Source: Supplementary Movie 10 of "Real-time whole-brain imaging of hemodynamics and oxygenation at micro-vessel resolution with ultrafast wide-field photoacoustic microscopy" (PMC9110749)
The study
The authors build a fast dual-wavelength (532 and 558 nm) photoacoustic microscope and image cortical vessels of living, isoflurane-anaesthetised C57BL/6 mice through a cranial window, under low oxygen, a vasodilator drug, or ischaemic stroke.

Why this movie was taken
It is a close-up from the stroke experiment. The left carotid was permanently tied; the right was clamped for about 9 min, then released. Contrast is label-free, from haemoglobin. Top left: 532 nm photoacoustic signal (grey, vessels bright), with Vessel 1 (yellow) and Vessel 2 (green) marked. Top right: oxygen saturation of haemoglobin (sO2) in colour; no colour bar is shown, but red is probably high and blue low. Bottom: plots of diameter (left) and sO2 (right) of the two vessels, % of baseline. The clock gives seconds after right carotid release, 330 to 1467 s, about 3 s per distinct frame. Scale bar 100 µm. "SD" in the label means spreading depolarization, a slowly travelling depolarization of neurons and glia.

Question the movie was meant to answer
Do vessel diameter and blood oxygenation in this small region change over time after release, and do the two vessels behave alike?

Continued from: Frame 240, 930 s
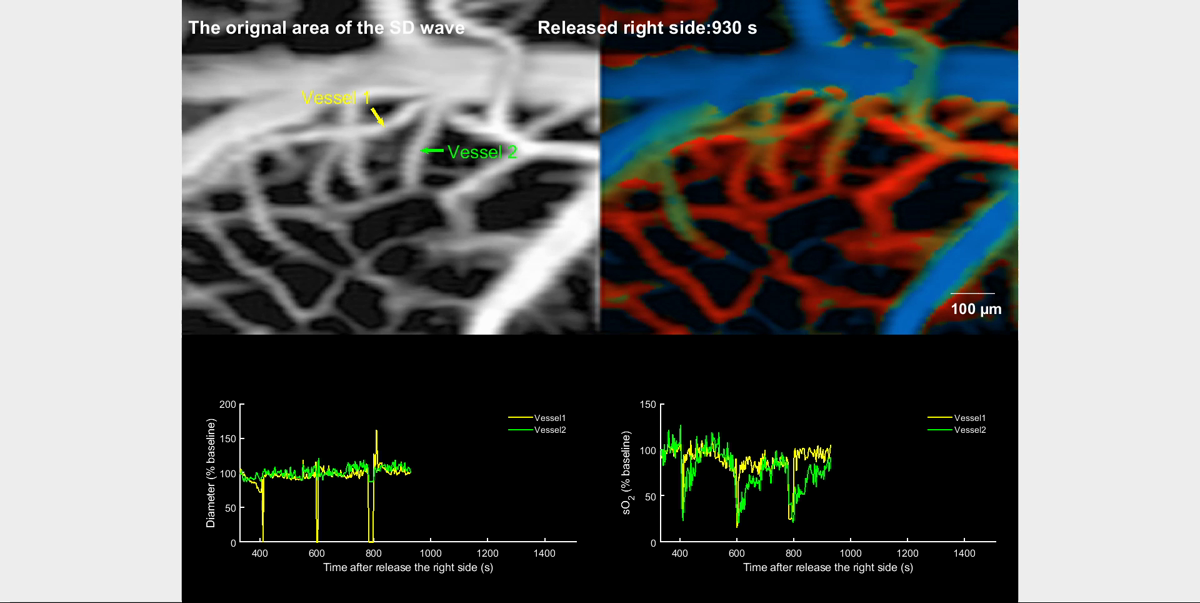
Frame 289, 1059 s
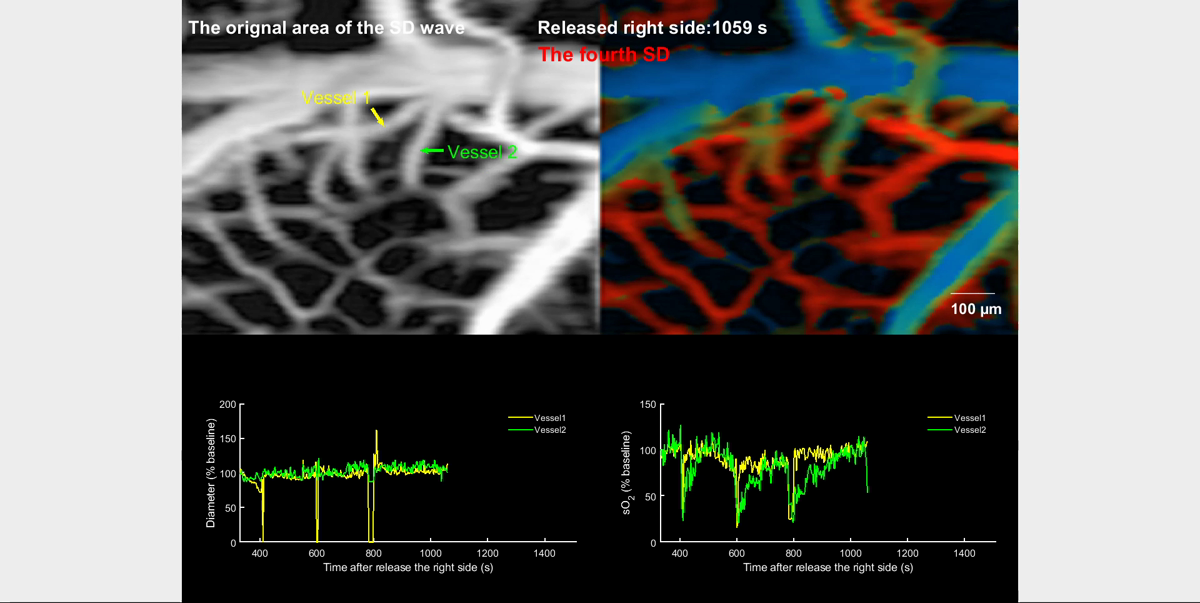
A fourth depolarization is annotated just after the tissue has fully recovered, and Vessel 2 again loses oxygen abruptly before Vessel 1 closes. Vessel 2's sO2 climbs from about 90% to rejoin Vessel 1 near 100% by about 980 s, then reaches roughly 110%. It holds near or above baseline after the label appears at 1032 s, but falls to about 55–60% by 1059 s with its calibre kept. This supports the view that a local oxygen shortfall is not needed beforehand.

Vessel 1 remains blood-filled, though slightly dimmer, and near baseline in both measures, but a mesh segment below Vessel 2 has lost almost half its signal and shifts to lower sO2. Small feeding vessels are probably constricting first, slowing flow while extraction rises; the venule-like Vessel 2 would reveal this early. The stout branch keeps high sO2, as an arteriole should.

The lower trunk gains oxygen unevenly from about 960 s, most clearly near 1044 s, before Vessel 2's fall. That fits a vein collecting well-oxygenated drainage while supply exceeds extraction. It is still partly raised at 1059 s, so blood in the larger vein does not yet show the local deficit.

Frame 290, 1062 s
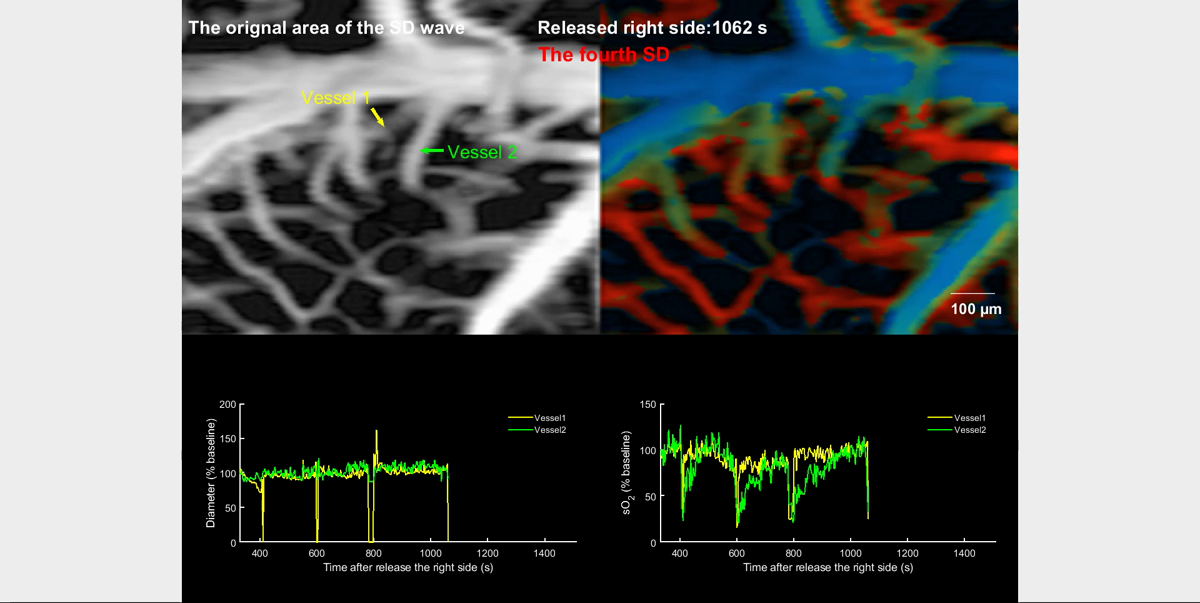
Vessel 1 closes or empties of red cells within about one 3 s step, as in the earlier constriction-like episodes. Its blood signal falls below half and its diameter drops from about 100% to zero, while Vessel 2 stays filled near baseline width but shifts to still lower sO2, with the plotted values ending near 25–35%. Vessel 2 therefore lost oxygen before Vessel 1 closed, so Vessel 1's closure cannot have started the deficit; the mesh segment below Vessel 2, already fading one step earlier, shows that constriction had begun elsewhere.

The stout branch loses most of its link to the bent branch and narrows but keeps high sO2, while the bent branch starts to lose oxygen and mesh segments below Vessel 2 fade further. This fits an oxygenated arteriole constricting and starving its downstream branches while depolarized cells probably keep extracting. Vessel 1, well oxygenated until it shuts, may be a small arteriole too.

The lower trunk still keeps its partly raised sO2, as though blood already in the vein has not yet been replaced by drainage from the deoxygenated tissue.

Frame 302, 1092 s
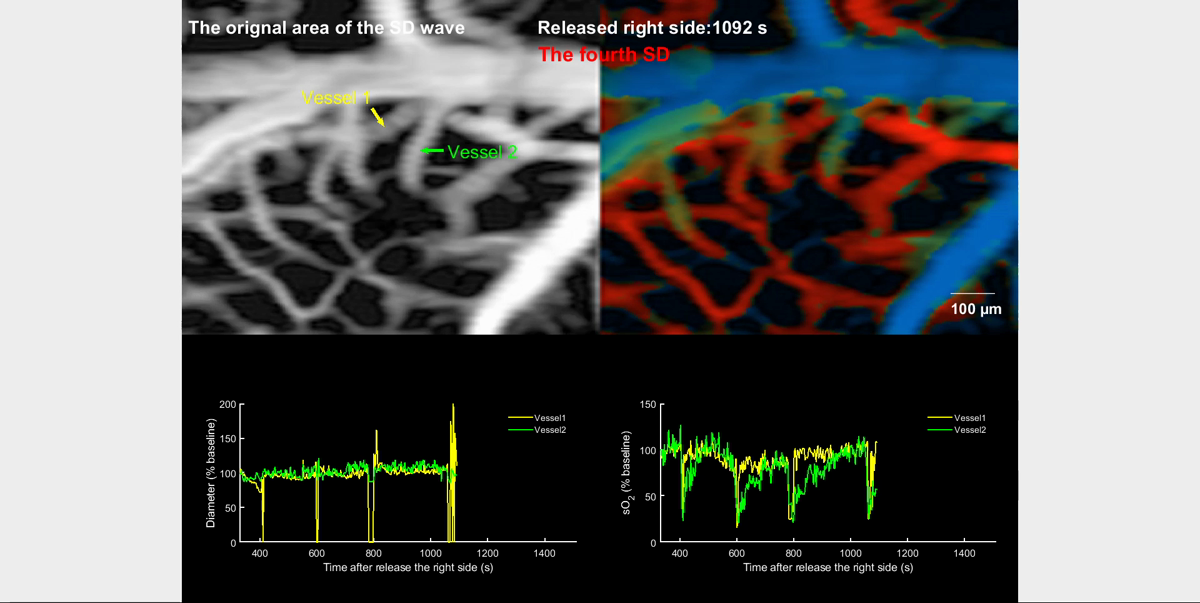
The tissue is reperfusing after the fourth depolarization, and fresh blood now visibly reaches the bent branch through the stout one. The stout branch is narrowest and broken at 1065–1068 s, widens by 1077 s and rejoins the bent branch by 1083 s. High sO2 fills the near end of the bent branch first and its far end by 1092 s. This order is the best evidence yet that the stout branch is a feeding arteriole, closing and then relaxing.

Vessel 1 reopens in two steps: about half its signal returns by 1074 s, most is lost again at 1080–1086 s, and it refills after 1089 s with sO2 near 100%. The mesh below Vessel 2 also reappears briefly at 1077 s and empties again. A second constriction, or a renewed failure of inflow, could do this. The diameter swings between zero and about 200% track this flicker, but the high values are probably failed width measurement. The crossing vessel fades by 1068–1077 s, brightens partly near 1086–1089 s, then dims again, so reflow is unstable as well as patchy.

Vessel 2 rises from about 25% to only 55–60% of baseline sO2 with its calibre held, and the lower trunk falls back to low sO2 by 1071–1074 s. Both fit drainage from tissue still extracting heavily or flowing slowly.

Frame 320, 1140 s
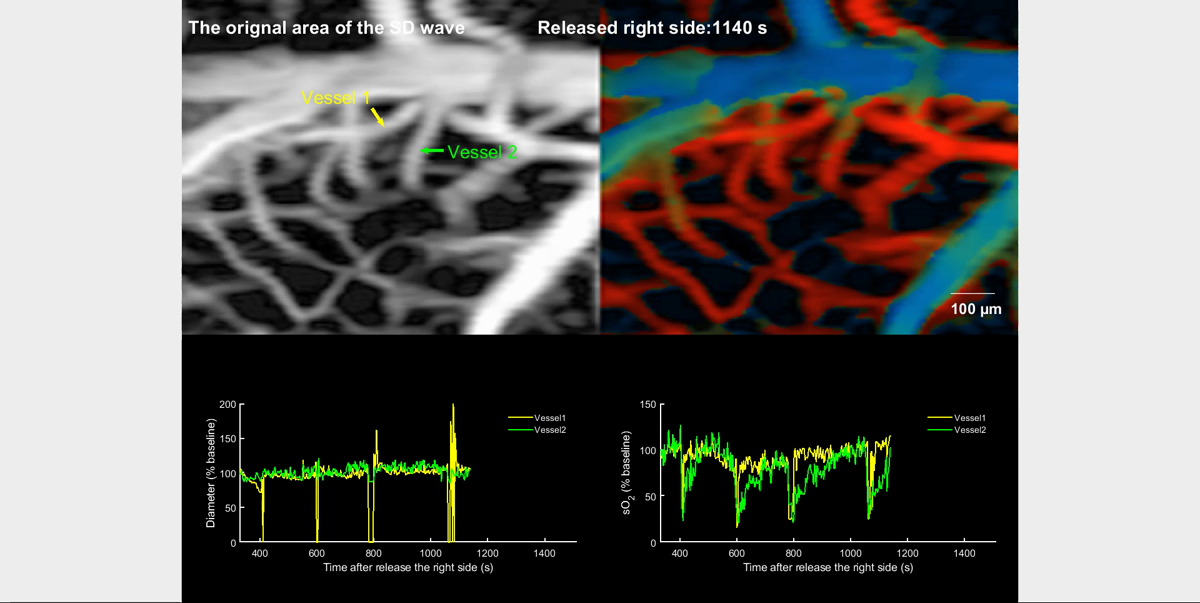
The tissue now pays off most of its oxygen debt from the fourth depolarization, as the last closed surface vessel refills. The vessel crossing the upper trunk begins to return by about 1125 s and is distinct at 1140 s, again consistent with delayed relaxation of a constricted arteriole. Its return coincides with better oxygenation, but the order does not show that it caused it. Parts of the mesh below Vessel 2 remain faint.

Vessel 2's sO2 rises from roughly 55–60% to about 100% of baseline, with setbacks, while Vessel 1 reaches about 115% and both calibres stay near 105%. Vessel 2's venule-like neighbours and the lower trunk gain oxygen together at 1125 s, dip at 1131 s and rise again. This fits improving drainage as inflow overtakes extraction, although a shared sO2 measurement fluctuation could contribute.

Recovery took only about 75 s, if it holds, which weakens my suggestion that each depolarization leaves a longer debt.

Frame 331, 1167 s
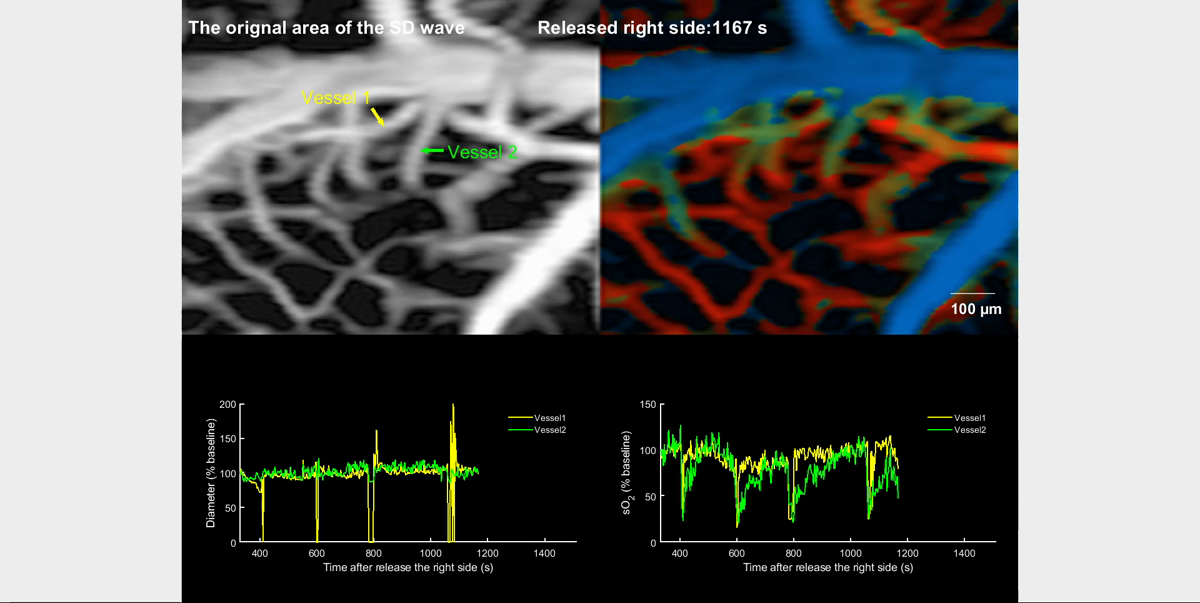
The oxygen recovery after the fourth depolarization does not hold: the tissue slips back into deficit although its vessels stay open and filled. Vessel 2's sO2 falls from about 100% to roughly 50% of baseline by 1167 s, while Vessel 1 slips from about 115% to near baseline and both calibres stay near 105%. So closure of these vessels cannot explain the loss, and no new depolarization is labelled.

The lower trunk and Vessel 2's venule-like neighbours lose oxygen first, by 1149 s; the bent branch and part of the stout branch follow by 1164–1167 s. Falling inflow or rising extraction would lower venous oxygen first, but a shared drift in the sO2 measurement could contribute. The later arterial-side drop hints at poorer supply from upstream, although low-sO2 blood from the crossing vessel may overlap the stout branch.

The 75 s recovery was therefore transient, and should not count against a lengthening oxygen debt.

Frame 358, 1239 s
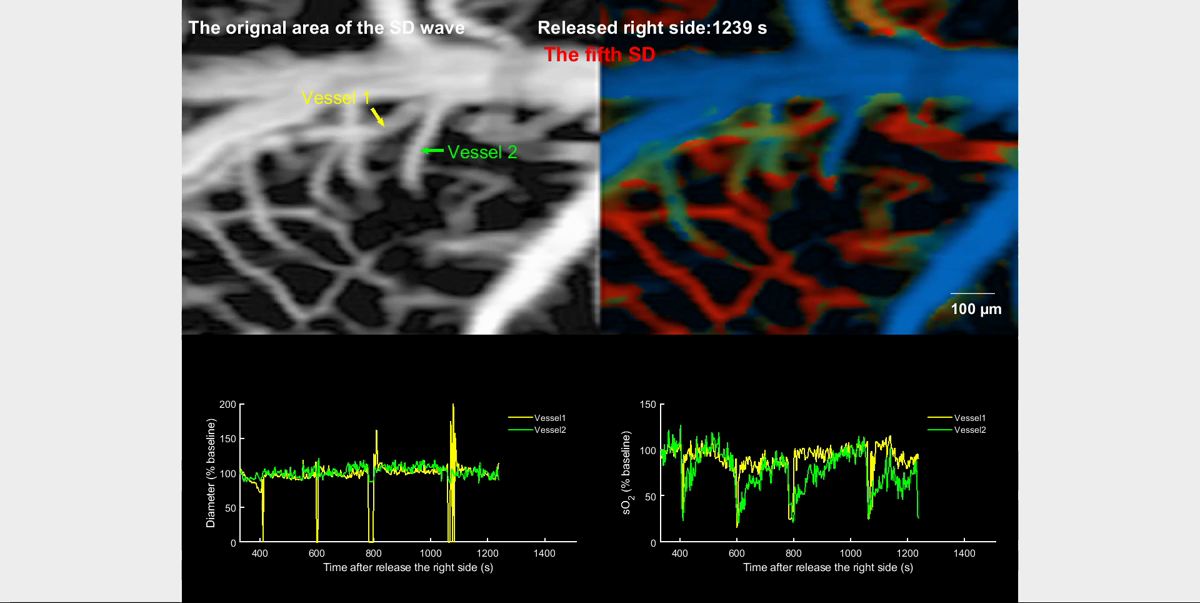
A fifth depolarization is now accompanied by constriction of the arteriole-like vessels, in tissue that had only partly repaid its oxygen debt, and this time the vessels close in the opposite order. Inflow seems to improve first: the bent branch regains high sO2 by 1203–1215 s, and the crossing vessel and lower trunk margins become less deoxygenated. Vessel 2 regains only about 60–85% of baseline.

The label appears at 1200 s, yet the vessels stay filled through 1227 s. The crossing vessel's part beyond the upper trunk then dims at 1230–1233 s, before the stout branch, its link to the bent branch and the mesh below Vessel 2 fade at 1236–1239 s. Earlier episodes began with Vessel 1, this mesh or the link and reached beyond the trunk last, so this wave may have entered from the far side of the trunk rather than starting here.

By 1239 s the stout branch is thin and cut off, and the mesh has emptied. Vessel 2 keeps its calibre but falls to about 25% sO2, as expected if inflow fails while cells keep extracting. Vessel 1's plotted width and sO2 remain near baseline, so its closure is not needed to produce this deficit; constriction of larger feeders is the likelier cause. The label cannot date the depolarization at these vessels, so the delay from it is not a neurovascular lag.

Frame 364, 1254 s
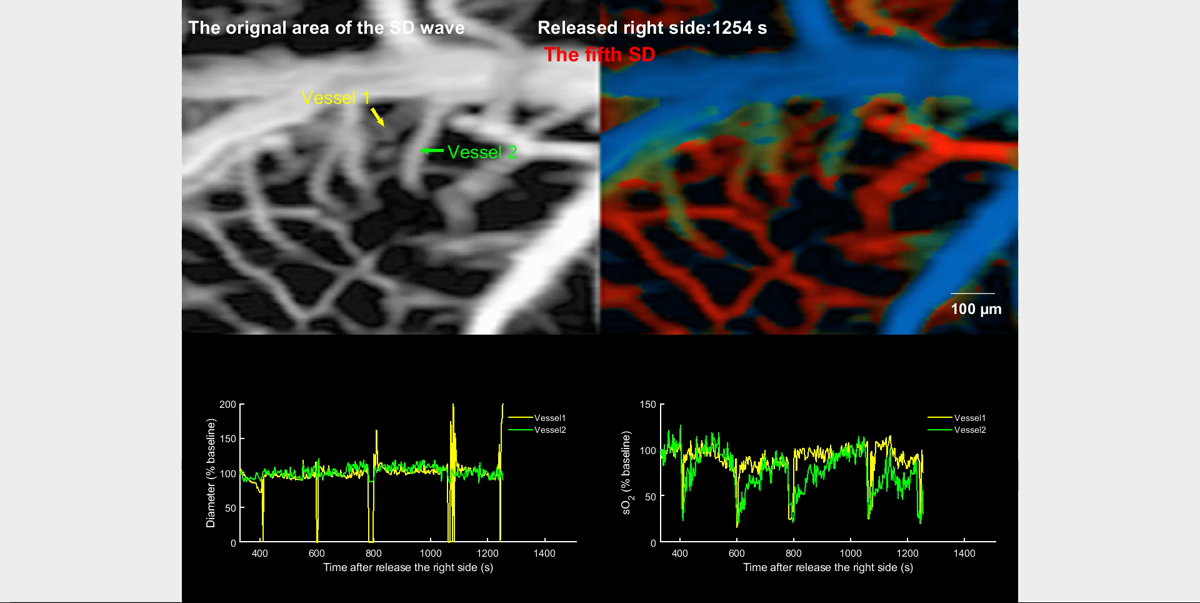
The feeding arteriole relaxes and reperfuses its downstream branch while Vessel 1, on the other side of Vessel 2, is only now closing. The stout branch, thinnest at 1239 s, brightens and widens from 1242 to 1248 s while the bent branch is still cut off. By 1251 s the link refills and the bent branch carries high sO2. Upstream widening before downstream filling repeats the order seen after the fourth episode, supporting the arteriole reading and reversible contraction.

Vessel 1 closes or empties last: its blood signal falls to about a quarter at 1245–1248 s and is still below half at 1254 s. Its width trace reads about 140% at 1242 s, zero at 1245 s, then swings up to about 200%; the high values are probably failed width measurement. Its loss follows Vessel 2's oxygen loss, so again did not start it, and it extends this episode's reversed sequence, from beyond the trunk through the stout branch to Vessel 1, in about 15 s.

Vessel 2 bottoms near 20% sO2 and starts an unsteady rise by 1251–1254 s as the feeder reopens, with its calibre held. This fits a venule receiving better-oxygenated drainage. It remains below baseline, and mesh beneath it is still faint, so reflow is incomplete.

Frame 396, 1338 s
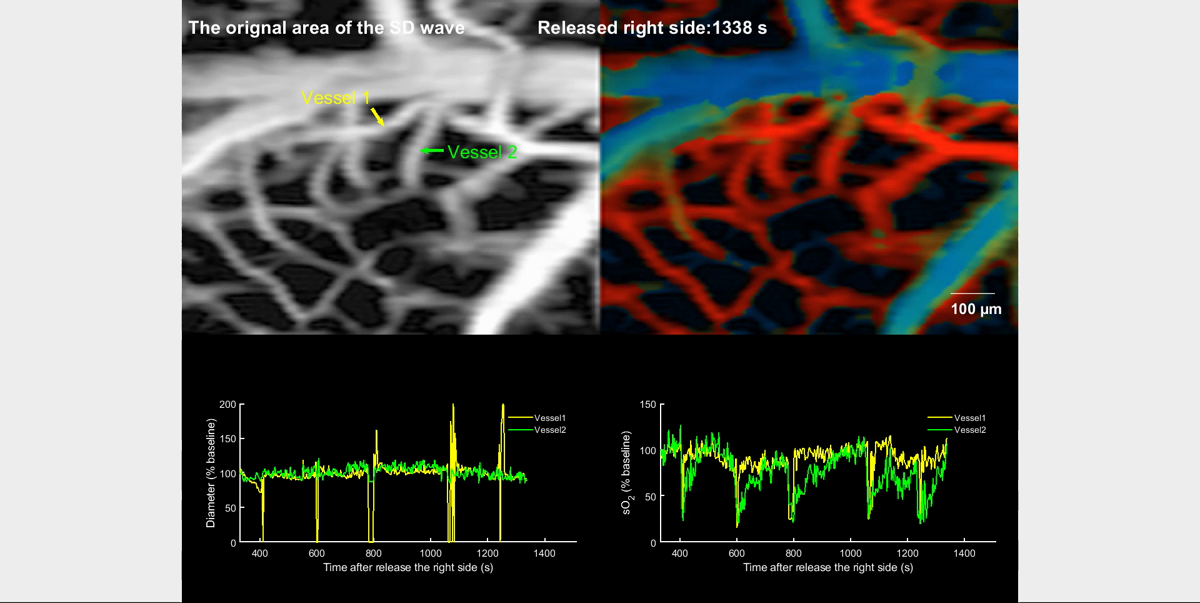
The tissue repays its oxygen debt from the fifth depolarization as inflow is restored and better-oxygenated blood reaches the draining side. Vessel 1 is filled again by 1266–1281 s, and mesh below Vessel 2 reconnects by about 1296 s, while Vessel 2 is still low in sO2. Its venule-like neighbours regain oxygen mainly from 1308 s. The crossing vessel starts to return then and is distinct by 1338 s, again the last to reopen.

Vessel 2 climbs unevenly from about 20% to 100% of baseline sO2, and Vessel 1 reaches about 110%, with both calibres near 90–100%. The lower trunk gains oxygen first along its margins, then across its width at 1338 s. Reflow before venous recovery fits delivery overtaking extraction as pumping demand probably eases, although the final shared jump could include sO2 measurement drift.

Recovery took about 95 s, shorter than after the third episode, so if it holds, the debt does not lengthen steadily as I suggested.

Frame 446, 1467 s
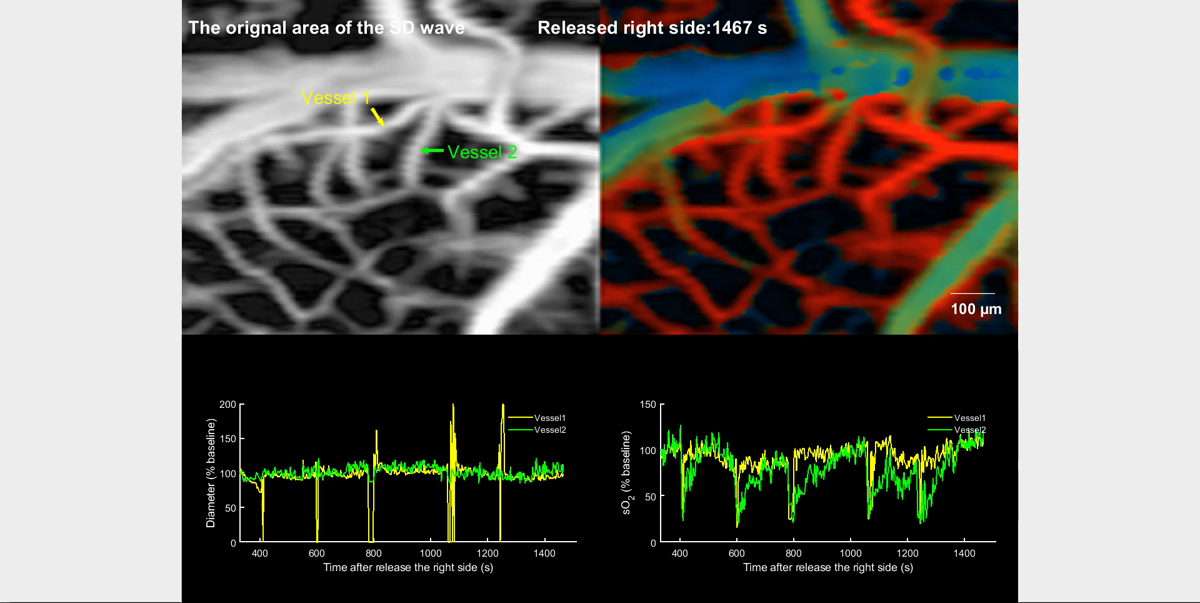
The tissue ends the movie with its oxygen debt repaid: all surface vessels are open, and supply exceeds extraction for more than a minute with no new depolarization labelled. After a brief setback near 1359 s, when the lower trunk loses oxygen and Vessel 2 dips, Vessel 2 rejoins Vessel 1 at roughly 105–115% of baseline sO2 from about 1380 s. The final jump at 1338 s was therefore partly transient, and recovery from the fifth episode took nearer 130 s than 95 s.

The lower trunk then gains oxygen to its highest level of this interval by 1467 s, and the upper trunk improves near the crossing vessel. With the feeders filled and both calibres near 95–105%, richer venous blood fits steady inflow and eased pumping demand, though low metabolism in injured cells would look the same.

Across the movie, Vessel 1 repeatedly loses its blood signal, whereas Vessel 2 keeps its calibre but loses oxygen longer: probably a constricting arteriole and a passive venule.

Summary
In this cortex, arterioles deliver oxygenated blood, neurons and glia extract oxygen, and venules drain the remainder. Haemoglobin contrast reveals filling and sO2, but not depolarization or flow.

Five depolarizations are labelled, from 390, 570, 750, 1032 and 1200 s. With each, Vessel 2 loses oxygen abruptly, to about 20–25% of baseline, while staying filled. Vessel 1's width trace drops to zero, and its blood signal is largely lost, around 411, 603, 786–800, 1062–1071 and 1245–1248 s. The feeding, arteriole-like stout branch also narrows and reopens each time. Probably, contraction cuts inflow while ion pumping raises demand.

Closure is ordered. In the first four episodes Vessel 1, the mesh and the link to the bent branch go first, then the stout branch, and the crossing vessel's part beyond the upper trunk last. In the fifth the order reverses. Most vessels refill within seconds to tens of seconds, but Vessel 2's oxygen takes about 50 s to more than 130 s to recover, with a relapse at 1167 s. By 1380–1467 s all surface vessels are open, sO2 is at or above baseline, and the trunks, probably veins, carry more oxygen than at 330 s.

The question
Yes, oxygenation and calibre both change repeatedly, and the vessels behave differently. Vessel 1 transiently loses its blood signal and measurable diameter in all five episodes (411, 603, 786, 1062, 1245 s), then returns to baseline width. Vessel 2 stays near 90–115% diameter, yet has longer oxygen deficits (657, 825, 1092, 1167 s). Both are near baseline in width and slightly above it in sO2 at 1467 s.

The movie answers clearly for this region that both properties change and that the vessels differ. It answers only partly how far Vessel 1 narrows: the blood signal is really lost, but closure cannot be separated from red-cell loss, overshoots near 200% are probably artefacts, and its sO2 while empty is unreliable. The cause remains inferred.

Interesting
1. Vessel 2 loses oxygen one or more steps before Vessel 1 fully closes in the first, second, fourth and fifth episodes (408, 597, 1059, 1239 s), but in the same frames mesh or feeding branches are already fading. Earlier constriction upstream, rising extraction, or both could explain this; the movie cannot order them at 3 s per frame. Faster imaging with potassium or DC-potential recording, red-cell velocity and tissue oxygen would separate them.

2. Constriction travels. It takes roughly 10 s in the first, second and fourth episodes (nearer 25 s in the third) to pass from around Vessel 1 to beyond the upper trunk, about 300 µm away. That is roughly 1–2 mm per minute, within the millimetres per minute known for spreading depolarization (PMC9259535). In the fifth it dims beyond the trunk first (1230–1233 s) and Vessel 1 last (1245–1248 s), so that wave may have arrived from elsewhere. In other work an ordered, propagating flow loss points to active constriction, whereas a pressure drop affects a large area at once (PMC9259535). The order is fairly certain, the wave's origin is not; whole-cortex imaging of all five waves with DC recording would test it.

3. Oxygen falls while vessels stay open, before the second label (540–570 s) and at 1167 s, before the fifth. Upstream inflow may fail, or demand rise, and favour the next depolarization. This is speculative: the third and fourth lacked a long slide, the fifth may not have started here, and sO2 drift is possible. Raising inspired oxygen or upstream flow between episodes could test it.

